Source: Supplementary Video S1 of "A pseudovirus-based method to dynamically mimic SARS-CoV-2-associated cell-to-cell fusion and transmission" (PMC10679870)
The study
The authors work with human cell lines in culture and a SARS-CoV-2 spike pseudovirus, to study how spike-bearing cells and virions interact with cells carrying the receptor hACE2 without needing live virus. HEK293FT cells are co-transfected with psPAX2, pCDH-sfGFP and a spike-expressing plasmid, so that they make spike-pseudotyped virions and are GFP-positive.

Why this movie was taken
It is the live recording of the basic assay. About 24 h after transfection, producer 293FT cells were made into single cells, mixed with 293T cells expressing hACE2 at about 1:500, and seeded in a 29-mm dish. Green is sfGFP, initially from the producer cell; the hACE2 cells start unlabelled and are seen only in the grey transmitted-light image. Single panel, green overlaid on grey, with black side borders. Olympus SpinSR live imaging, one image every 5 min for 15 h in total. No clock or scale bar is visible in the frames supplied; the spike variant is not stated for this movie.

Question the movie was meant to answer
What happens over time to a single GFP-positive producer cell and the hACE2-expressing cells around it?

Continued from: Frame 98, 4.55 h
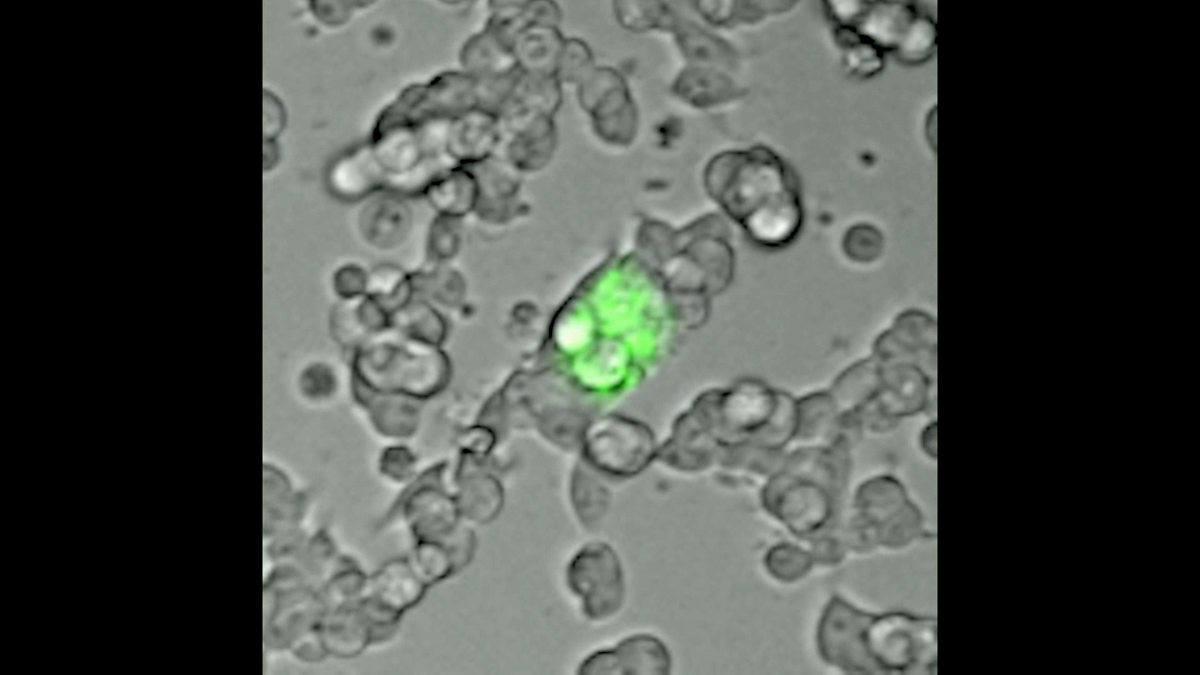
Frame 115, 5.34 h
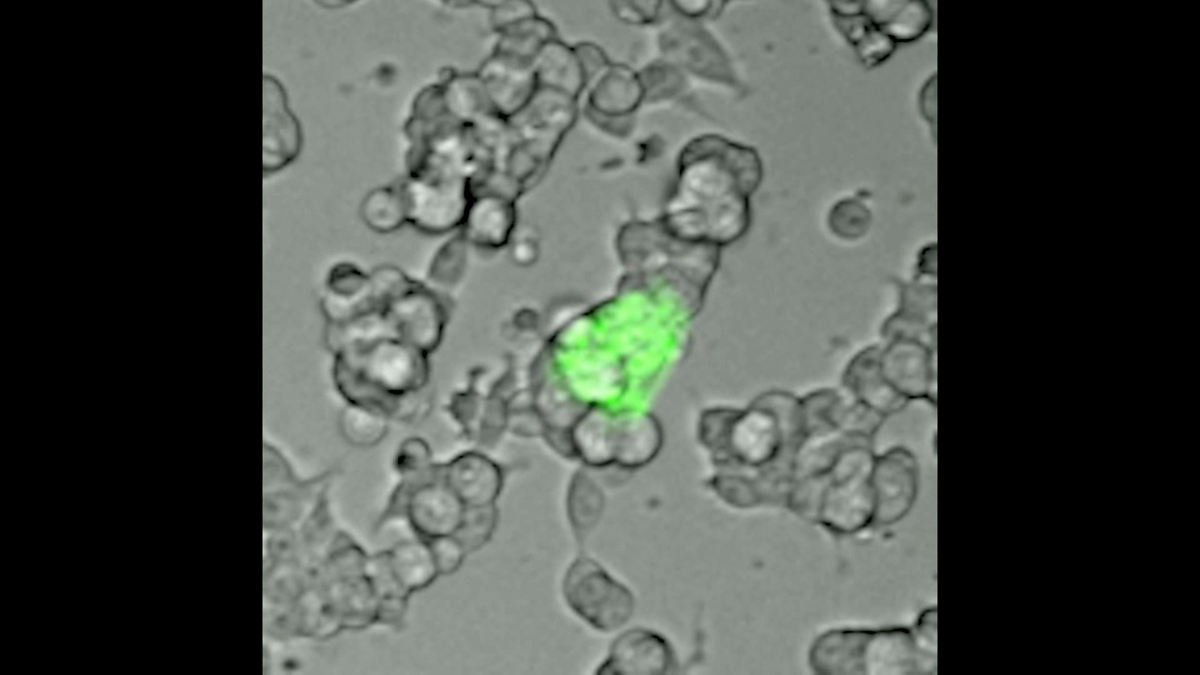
The syncytium probably takes in the nearest cell of the unlabelled group on its upper flank. That cell is outside the labelled area at 4.55 h; from about 4.97 h its border blurs, and by 5.20–5.34 h sfGFP occupies its place and the body lengthens toward the remaining cells. Gradual entry followed by border loss fits a widening fusion pore, though labelled cytoplasm sliding over the cell is possible. The round compartment keeps a distinct rim. The bright spot moves to the upper-left margin and begins to project beyond it by 5.25–5.34 h, so it is probably a cell that overlapped the syncytium without joining it.

The rounded cell on the lower edge probably divides: it forms two equal lobes by 5.20 h, separated by a deep cleft at 5.34 h, with almost no sfGFP. Contact with the syncytium evidently does not prevent neighbouring cells from dividing. Its link to the right-hand chain thins and breaks around then, while the left-hand bridge breaks earlier beside a ragged cell. The upper-right cluster is drawn onto the syncytium's chain, so my 3.94 h idea that this link was giving way looks wrong.

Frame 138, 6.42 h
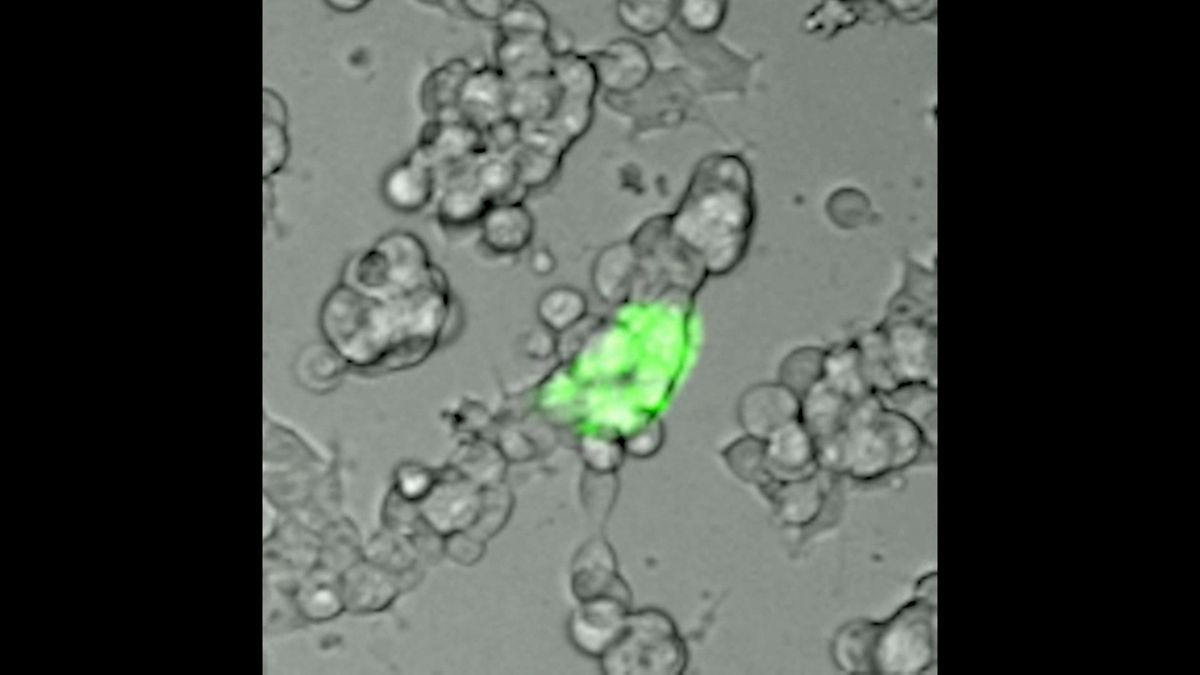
The syncytium probably takes in part of the neighbouring pair on its lower edge. Both lobes are pale at 5.53 h; at 5.72 h sfGFP occupies a rounded lobe that still has its own outline, and by 6.1–6.2 h that outline is lost in a labelled area that reaches lower. Entry before border loss fits fusion. Two small unlabelled cells remain below at 6.42 h, so labelled cytoplasm sliding over the pair is possible. The upper flank shows no further advance despite contact.

The trapped compartment's rim breaks up between about 5.6 and 6.0 h, and by 6.42 h bright rounded domains separated by dimmer seams fill the body. The compartment may have been an enclosed cell that merged late, or a vacuole that collapsed. Nuclei containing sfGFP or thick, incompletely merged lobes could explain the domains. The body's left end becomes pointed where it joins the flat group, suggesting adhesion and traction.

The pale cell that was overlapping the upper-left edge comes free by about 5.5 h and remains outside, rounded and unlabelled: prolonged contact without fusion.

The left-hand clump detaches from its upper link and compacts without sfGFP, consistent with adhesion and cortical tension rather than transfer from the producer.

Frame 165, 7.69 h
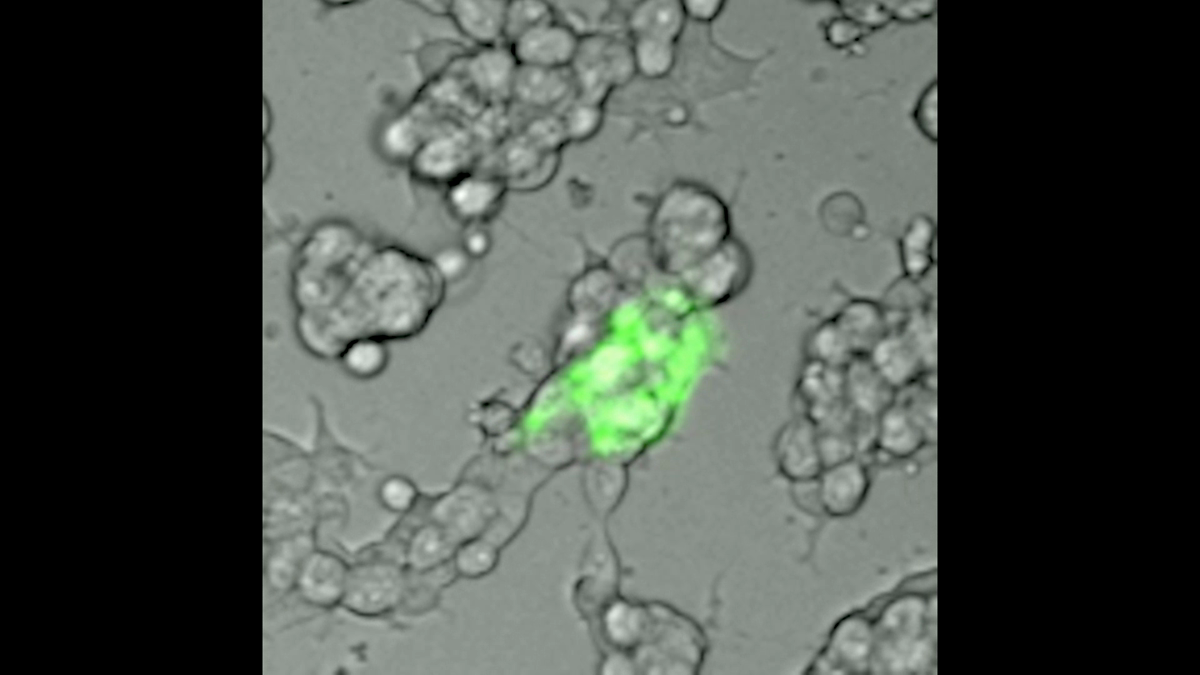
The syncytium resumes growing and begins to spread on the dish, its labelled area rising by about a third. At the upper right, dim sfGFP enters a narrow cell wedged between the body and the rounded pair from about 6.9 h. It fills that cell by 7.1 h, forms a bright spot by 7.27 h and strengthens through 7.69 h, while the cell keeps its outline. A newly opened but narrow fusion pore fits this slow filling; a labelled protrusion remains possible. The pair beyond stays unlabelled, although drawn closer.

At the opposite end, labelled cytoplasm reaches dimly into the flat group by about 6.9–7.1 h, then draws back into a narrow tail with a bright tip beside a still-pale cell. Extension along that cell therefore fits better than complete fusion. The right-hand small cell below loses its outline by about 7.1 h, perhaps by incorporation.

From about 7.1 h, dim sfGFP extends past the syncytium's outer edge as a ragged fringe, probably a thin adhering lamella. The upper-left pale cell presses back against the syncytium without becoming labelled.

The detached left-hand clump turns and shifts as a unit, probably cohesive but weakly anchored, and a small bright cell comes to lie between it and the upper clump.

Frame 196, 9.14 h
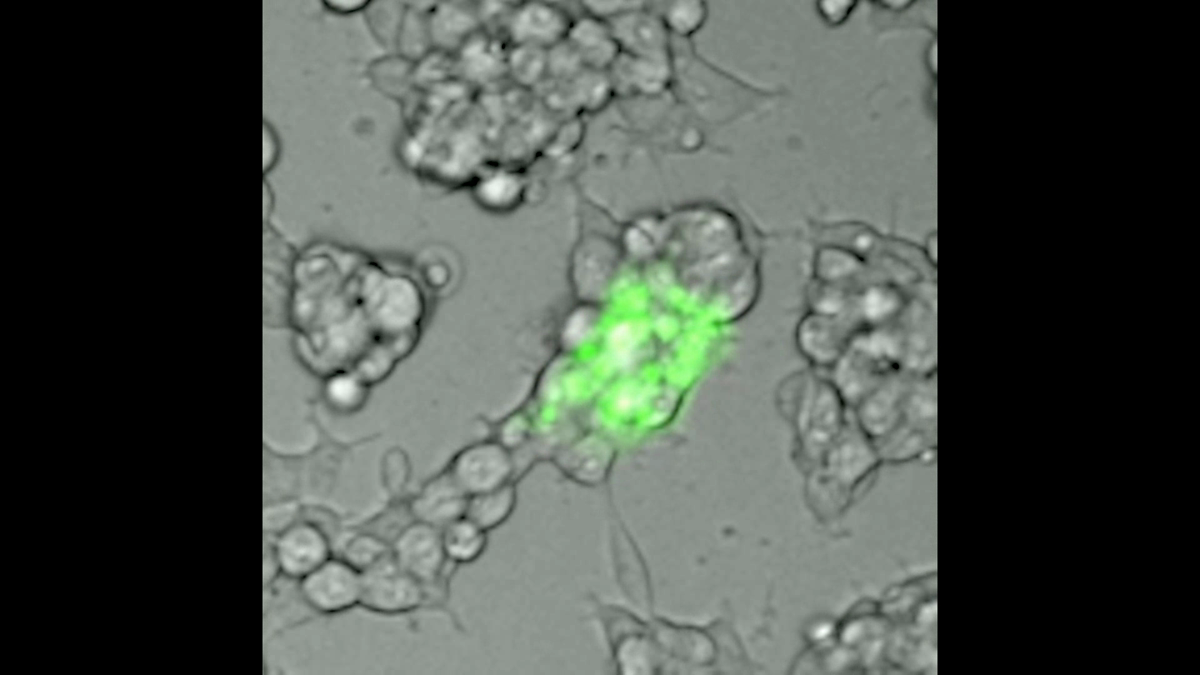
The syncytium finishes drawing in the narrow cell at its upper-right junction and otherwise grows little, by about an eighth in labelled area. That cell brightens steadily and by about 8.5–8.7 h forms a band continuous with the body, which supports fusion through a pore that widened slowly. The rounded pair beyond compacts under one smooth contour, yet remains unlabelled almost two hours after sfGFP reached its edge. The body's sfGFP turns patchier while the thin fringe on its outer side persists, in keeping with continued adhesion. The tail at its lower-left end thickens between about 7.9 and 8.2 h, which may be cytoplasm flowing in rather than fusion, since the pale cell beside it stays dim.

Unlabelled neighbours keep growing. In the lower-left chain, one cell rounds up at 8.16–8.44 h and two smaller cells occupy its place by 8.67 h, probably mitosis. A cell on the syncytium's upper edge rounds similarly, then gives way to a smaller bright cell, less clearly a division. The cell on the upper-left flank spreads and extends a process toward the upper clump without gaining sfGFP: contact, again, is not sufficient for fusion.

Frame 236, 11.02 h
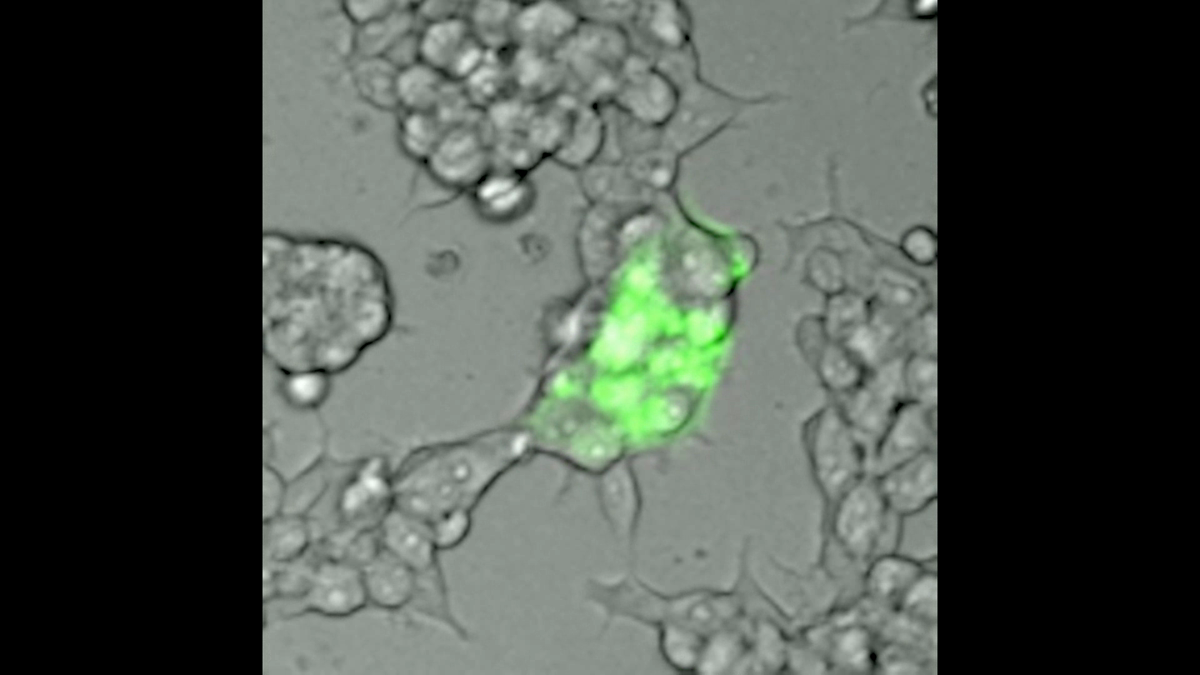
The syncytium extends sfGFP around and over neighbours at both ends without clearly adding one. At the lower end, dim sfGFP spreads gradually between about 9.2 and 10.1 h over one flat cell and around another, which is left as a darker island, and it persists. Both cells keep outlines and internal detail. A fused cell should fill evenly, so a thin labelled layer wrapping unfused cells fits better than late fusion. At the upper right, sfGFP reaches the pair's far edge by 10.08 h, then forms a bright spot and thin rim around a still-pale round cell. A labelled protrusion is probably wrapping the pair, though one partner may have joined. No isolated cell becomes labelled, so there is still no sign of transduction.

The lower-left chain flattens into a tapered, unlabelled body, while the spindle below shortens toward the syncytium, probably under traction. The detached clump compacts into a smooth mass without sfGFP. Two small, bright unlabelled cells near the clumps appear to collapse into ragged remnants by 10.08 and 10.69 h, probably death unrelated to fusion.

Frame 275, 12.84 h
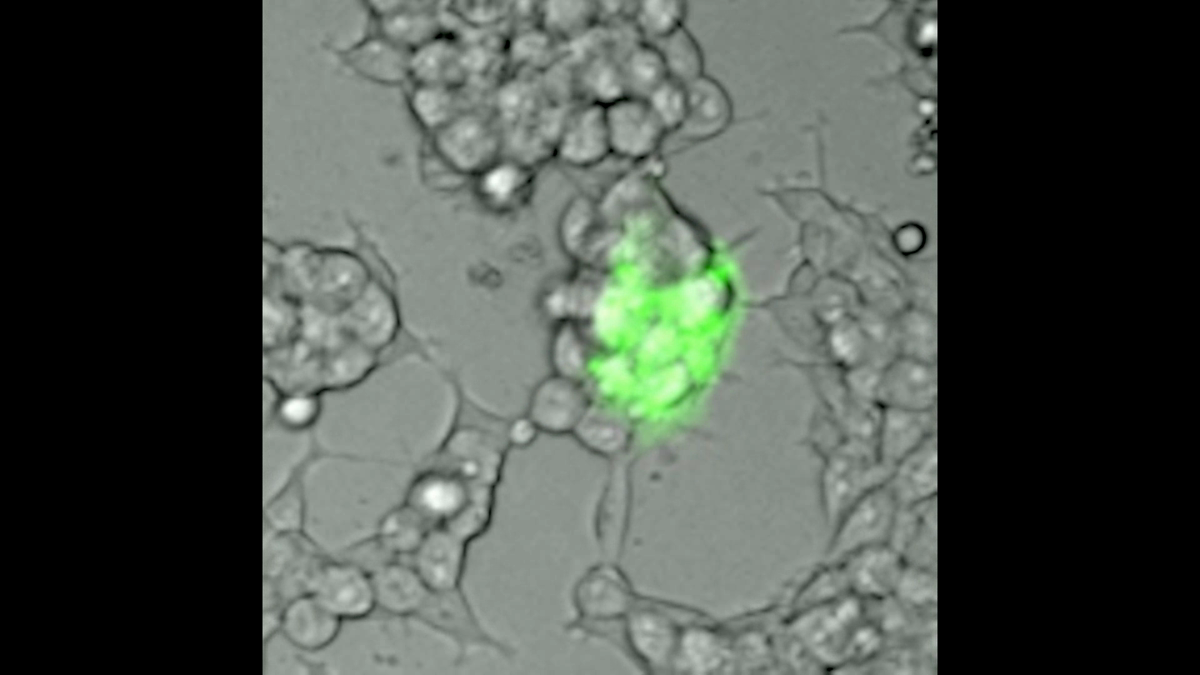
The syncytium draws its labelled cytoplasm inward and adds no clear partner. At its lower end, the dim sfGFP over and around the flat neighbours recedes steadily from about 11.7 h, and by 12.84 h two rounded, almost unlabelled cells stand there with their own borders. Cells that had truly fused should not shed their sfGFP this way, so a retracting layer of labelled cytoplasm fits better than dilution.

At the upper right, the rim of sfGFP gathers into a compact spot by 11.91 h, which later merges into the outer fringe. The large round cell beside it stays pale, favouring a labelled protrusion over fusion. The remaining body is packed with rounded domains outlined by bright seams, either clustered nuclei or cells incompletely fused or overlain.

Unlabelled neighbours reconnect mechanically: the spindle below links to the lower group around 11.9 h and lengthens into a taut bridge, while processes link the left-hand clump to the lower-left cells. No isolated cell has gained sfGFP, so transduction remains undetected.

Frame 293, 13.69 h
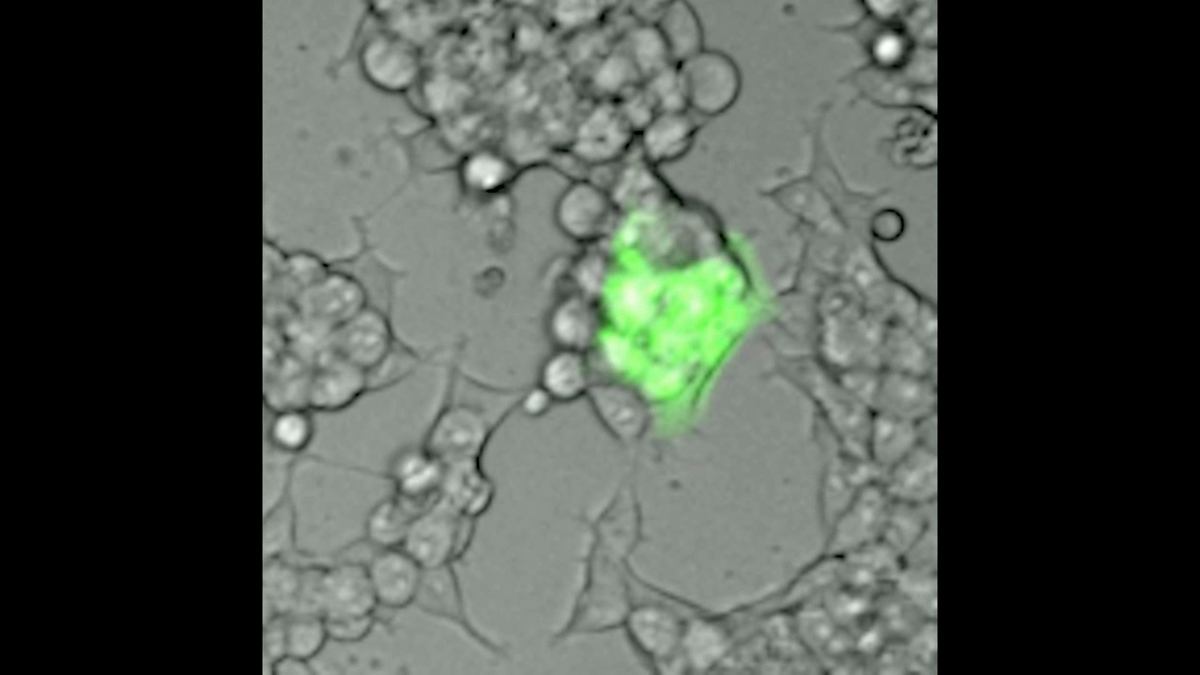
The syncytium now spreads and pulls outward rather than clearly adding a partner. From about 13.12 h its outer fringe extends toward the right-hand cells, and by 13.69 h it ends in a point there and in another at the lower end, with a smooth inward-curving edge between them. Fine lines run along that edge, probably actomyosin bundles under tension between adhesions. The tip reaches processes of the right-hand cells, but no sfGFP appears beyond it. Inside, the rounded domains blend, through further mixing or flattening.

The unlabelled cells along the opposite flank still exclude sfGFP despite hours of contact. One stays large, round and smooth until about 13.45 h, then by 13.55 h is abruptly smaller and brighter, with a curved cleft across it and a smooth contour. It may be dividing with one daughter out of view; shrinkage is the alternative, but it does not bleb or fragment.

The rounded cell at the foot of the lower bridge flattens into a triangle, while the bridge thins to a faint strand toward the syncytium, so traction is redistributed. Two cells at the upper clump's margin become smoothly round, perhaps entering mitosis or swelling.

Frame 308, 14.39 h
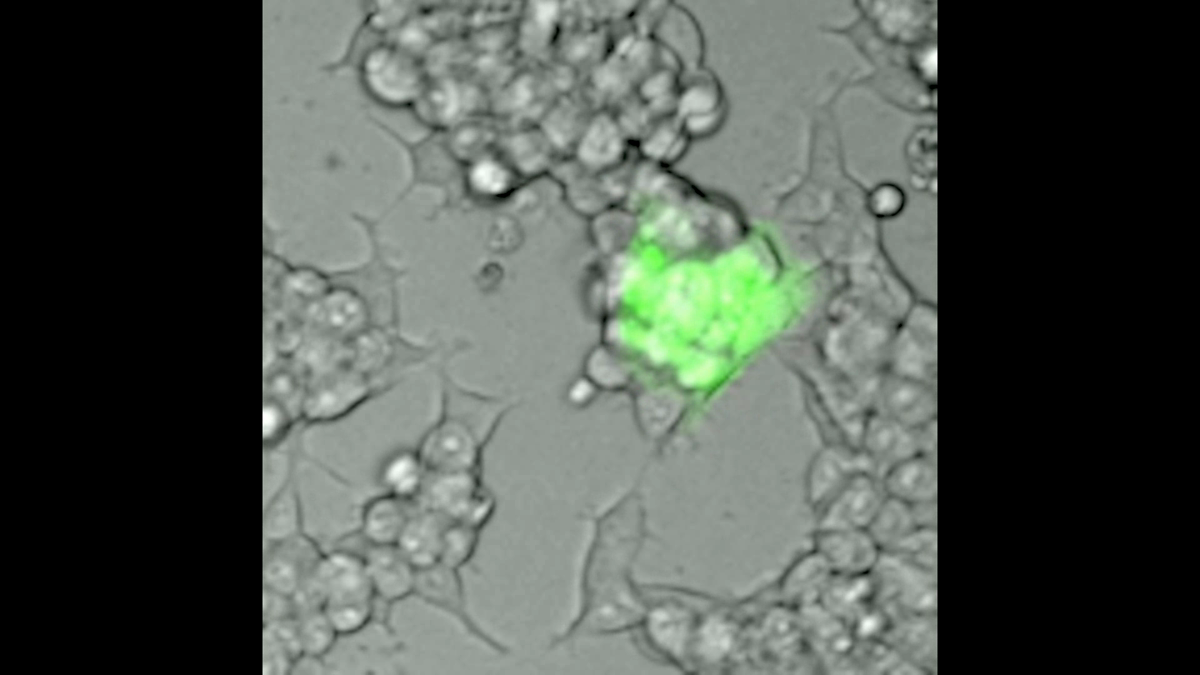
The syncytium pulls itself toward the right-hand cells, probably by gripping the dish with its spreading front while contraction draws the rest along. Its pointed tip broadens steadily into a fringe with fine spikes that reaches those cells, and the taut lower edge straightens. The unlabelled cells on its opposite flank are dragged with it, and their strand to the lower-left chain stretches and thins until it is barely traceable after about 14.1 h. The lower bridge also thins until it is hardly traceable. The right-hand cells show no sfGFP despite apparent contact, so no new fusion is evident.

A round neighbour on the upper-left flank probably divides: it shows a bar-like band, perhaps a metaphase plate, at 13.78–13.92 h, and two smaller unlabelled cells occupy its place by 14.06 h. One swollen cell at the upper clump's margin becomes two lobes by 14.39 h, favouring mitosis there too. The small bright flank cell softens and flattens rather than fragmenting, which argues against death.

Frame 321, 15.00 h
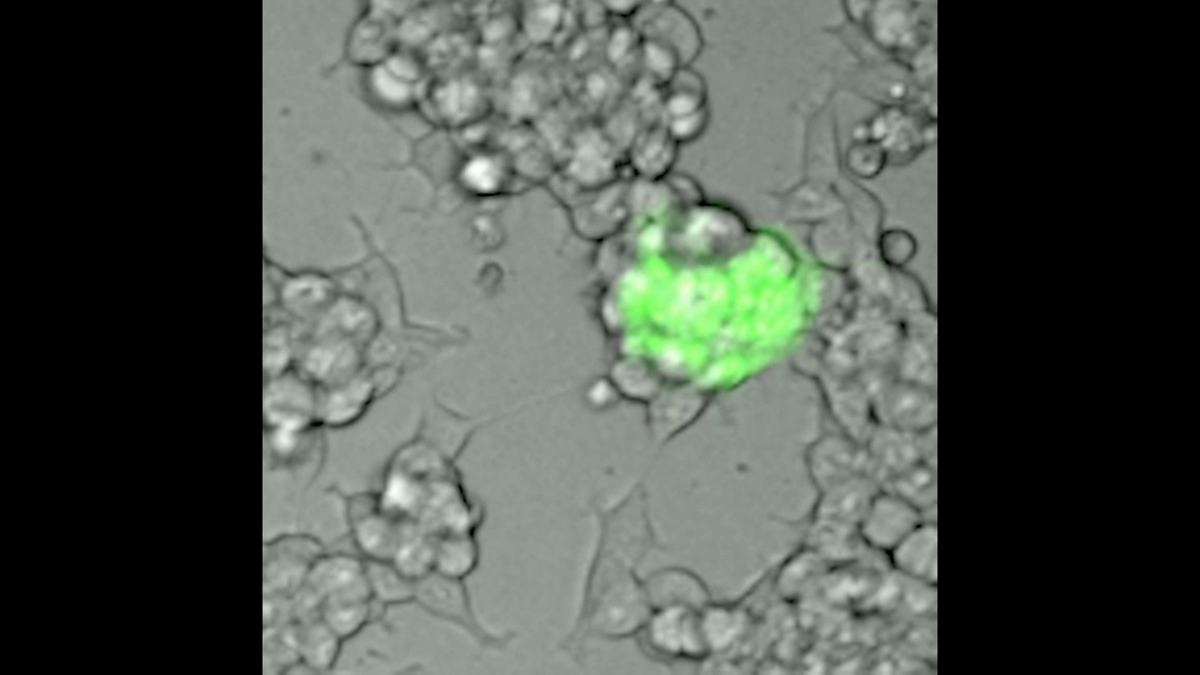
The syncytium lets go of the dish along its lower side and draws itself together, while its front stays pressed against the right-hand cells. Its lower tip shortens until about 14.72 h, and the taut edge then bulges outward by 15.00 h, as expected if adhesions there release and cortical tension rounds the body. The front broadens into the contact, yet those cells gain no sfGFP. The large pale cell on the upper flank also stays largely unlabelled, with sfGFP only alongside it.

A fine, straight strand still links the flank to the lower-left chain, and the lower bridge is traceable, so these cells remain tethered under tension. The second swollen cell at the upper clump's margin shows a dividing seam, probably mitosis.

Over 15 h, sfGFP spread only from this contiguous body. Its in-focus labelled area about doubled between 4.2 and 9.1 h and changed little afterwards, favouring contact-dependent fusion that slows, although flattening and spreading also enlarge the area. No separate cell became labelled, so transduction was not detected here.

